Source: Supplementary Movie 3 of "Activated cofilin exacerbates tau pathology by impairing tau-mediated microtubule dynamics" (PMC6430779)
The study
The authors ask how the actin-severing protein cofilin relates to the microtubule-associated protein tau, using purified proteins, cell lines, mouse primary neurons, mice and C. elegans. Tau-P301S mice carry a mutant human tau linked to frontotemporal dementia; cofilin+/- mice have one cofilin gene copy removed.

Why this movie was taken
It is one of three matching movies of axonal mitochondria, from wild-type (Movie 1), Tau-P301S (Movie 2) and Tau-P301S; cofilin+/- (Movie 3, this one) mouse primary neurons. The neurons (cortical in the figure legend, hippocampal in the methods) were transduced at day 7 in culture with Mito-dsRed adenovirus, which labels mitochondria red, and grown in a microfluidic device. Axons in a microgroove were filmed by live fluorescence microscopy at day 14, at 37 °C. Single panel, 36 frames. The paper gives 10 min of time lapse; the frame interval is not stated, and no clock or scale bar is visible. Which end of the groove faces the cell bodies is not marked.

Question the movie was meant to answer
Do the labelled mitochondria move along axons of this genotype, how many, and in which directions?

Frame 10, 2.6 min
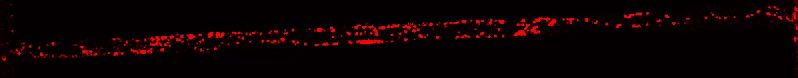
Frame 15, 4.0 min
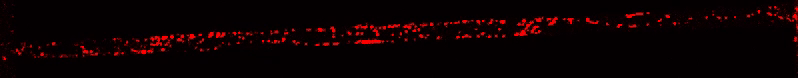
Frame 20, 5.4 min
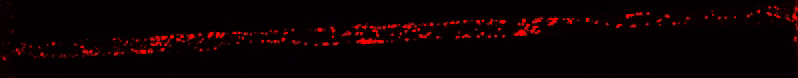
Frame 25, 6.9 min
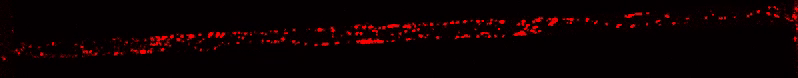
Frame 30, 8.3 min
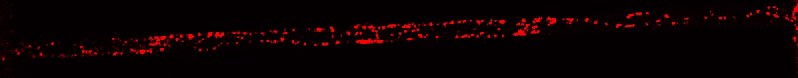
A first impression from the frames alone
Probable movers running in opposite directions both slow in nearly the same stretch of the bundle. Seen: the inward bar makes full hops of about a tenth of the filmed length up to 4.3 min, then much shorter steps to 5.1 min in the upper file. The bar running the other way from 6.3 min also takes short steps there at 7.4-8.0 min. The notes treat these as two separate slowings. Inference: if both lie on one track, a local property of that stretch (tau-rich microtubules, microtubule ends, crowded or anchored organelles, a narrow axon) explains this better than a motor switch in one organelle. Known from other work: tau patches slow or detach kinesin more than dynein, so slowing in both directions would point partly to physical crowding. There are only two movers, each sampled about every 17 s, and they could be in neighbouring axons.

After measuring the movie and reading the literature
Two slowing mitochondria, no demonstrated shared slow zone
Two labelled mitochondria running in opposite directions both slow down in the middle of the filmed nerve fibres, but mostly at different places and apparently on different tracks, so the movie gives no good evidence for a local roadblock.

What cannot be tested comes first. The decisive test is whether both mitochondria share one axon; it needs a membrane marker and faster filming, which this movie lacks. A role for tau is untestable too.

The idea is that two mitochondria moving in opposite directions slow in the same stretch, which would suggest a fixed obstacle. Both slowings are seen (2 of 2 movers, one movie). The leftward mover A hops 83-89 px per frame to x=508, takes steps of 30, 19, 11 and 21 px to x=427, and apparently regains about 60 px per frame. The rightward mover C leaves a standstill at x=360, steps 36, 29 and 70 px, and nearly stops at 495-510.

One shared slow zone is not shown. The slow stretches overlap by about 13 px; random placement gives at least that in 17% of trials. If its frames are linked correctly, C is fastest across 425-495, where A crawled; no other source was found for C's frame-27 bar. In the dark gap at x 506-513 the main bars lie about 4 px apart, whereas stationary spots barely shift, although A also has a weak component at C's height. At x about 425 A is 10 px below C, apparently crossing to the lower file. Between about 450 and 505 both lie within the upper file, so a shared axon there remains possible.

A third mover, B, probably crosses most of A's slow stretch in one interval: 672, 582, 493, 409. This is the case the first reader said would refute the idea, but it is weak. B is recovered in 8 of 15 detection settings, against 15 of 15 for A's fast run. Its frame-8 point lies on a stationary spot, it is absent from the predicted place in frame 10, and it may instead have halted at 493-498. I do not rest the verdict on it.

In wild type, one mover also slows sharply, so slowing is not particular to this genotype. Tau-P301S has almost no movers and cannot be compared.

The source paper counts moving mitochondria and shows kymographs (Fig. 3) without analysing speed by position. Position-fixed slow foci were demonstrated by repeated tracking in zebrafish axons (PMC6579510), so the general idea is known and this movie adds nothing firm.

The best reading, about 80%, is ordinary stop-and-go transport in neighbouring axons, perhaps with A hindered as it changes lane. A shared obstacle keeps about 10%. The cause of either slowing is inference.

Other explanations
1. Shared local obstacle on one track (tau patch, microtubule ends, stationary mitochondria, narrow axon). For: 13 px overlap beside many stationary mitochondria; such foci exist in zebrafish axons (PMC6579510); if B halted at x 493-498 it would be a third slowing there. Against: lateral offset, mostly non-coincident profiles, probable full-speed B. About 10%.
2. A alone is slowed where it changes lane (y 24, 20, 21, 23, 34 over x 508-427). For: slowing and lane change coincide. Against: little extra path (about 23 px of path for 21 px in x at f19-f20). About 25% as a contributor; compatible with the best explanation.
3. Mis-linking of A (f19-f20) or C (f26-f27). For: gaps of 21 and 70 px between single frames. Against: distinct blobs, no rival source found for C's f27 bar. About 20% for at least one wrong link; this would weaken the finding further, and would also remove C's fast crossing as evidence.
4. Drift, splice or repeated frames: excluded.
5. Tau-specific effect: untestable here (no tau, membrane or polarity marker; Tau-P301S has no movers). Below 3%.

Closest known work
Nearest: PMC6579510 (opened). Repeated tracking of 16 mitochondria along one zebrafish axon stretch found distinct foci of slow progress, many at stationary mitochondria and some on free track, plotted for both directions. Same: position-fixed slow foci. Differs: one axon region, nanometre tracking, no tau model. Left as new here: nothing demonstrated; only the tau-mutant, reduced-cofilin setting would be new.
PMC3215736 (opened): tau-dependent mitochondrial pausing in cultured neurons; no position analysis in the passages read.
PMC9561864 (opened): P301L tau reduces anterograde but not retrograde mitochondrial transport; counts, not local slowing, in the passages read.
PMC6823667 (opened, only reference-list passages returned): review of crowding and cargo movement.
PMC7873188 (abstract opening only): vesicles pause at microtubule ends.
PMC11130734 (abstract opening only): cargo response to tau depends on the motor set.

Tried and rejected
Whole-height kymographs merge the files of mitochondria; replaced by x,y events and strips. A check stopped with an error after its first panel and was redone.
Measurements that went against my reading: the 13 px overlap; the weaker component of A's bar at C's rows; the looser chain test, 2 runs with P(2 or more) = 0.086; the stricter threshold (P = 0.001) was chosen after seeing the tracks. In the sweep B is lost in 7 of 15 settings, including every one with the highest size cut or the highest threshold; P(2 or more) where B is kept is 0.070 at the loosest setting and 0.015 or less at the other 7. B's f8 blob ranks only 4th of 36 at its place and sits on a stationary spot. B is absent from its predicted f10 place (rank 27 of 36), and it was already near x=674 in f5, so it was not at full speed before f6. An event at x=498 in f9 allows the alternative that B halted at 493-498, where C later slowed.
Not possible: axon identity (no membrane marker), finer sampling, conversion to micrometres (no scale bar).

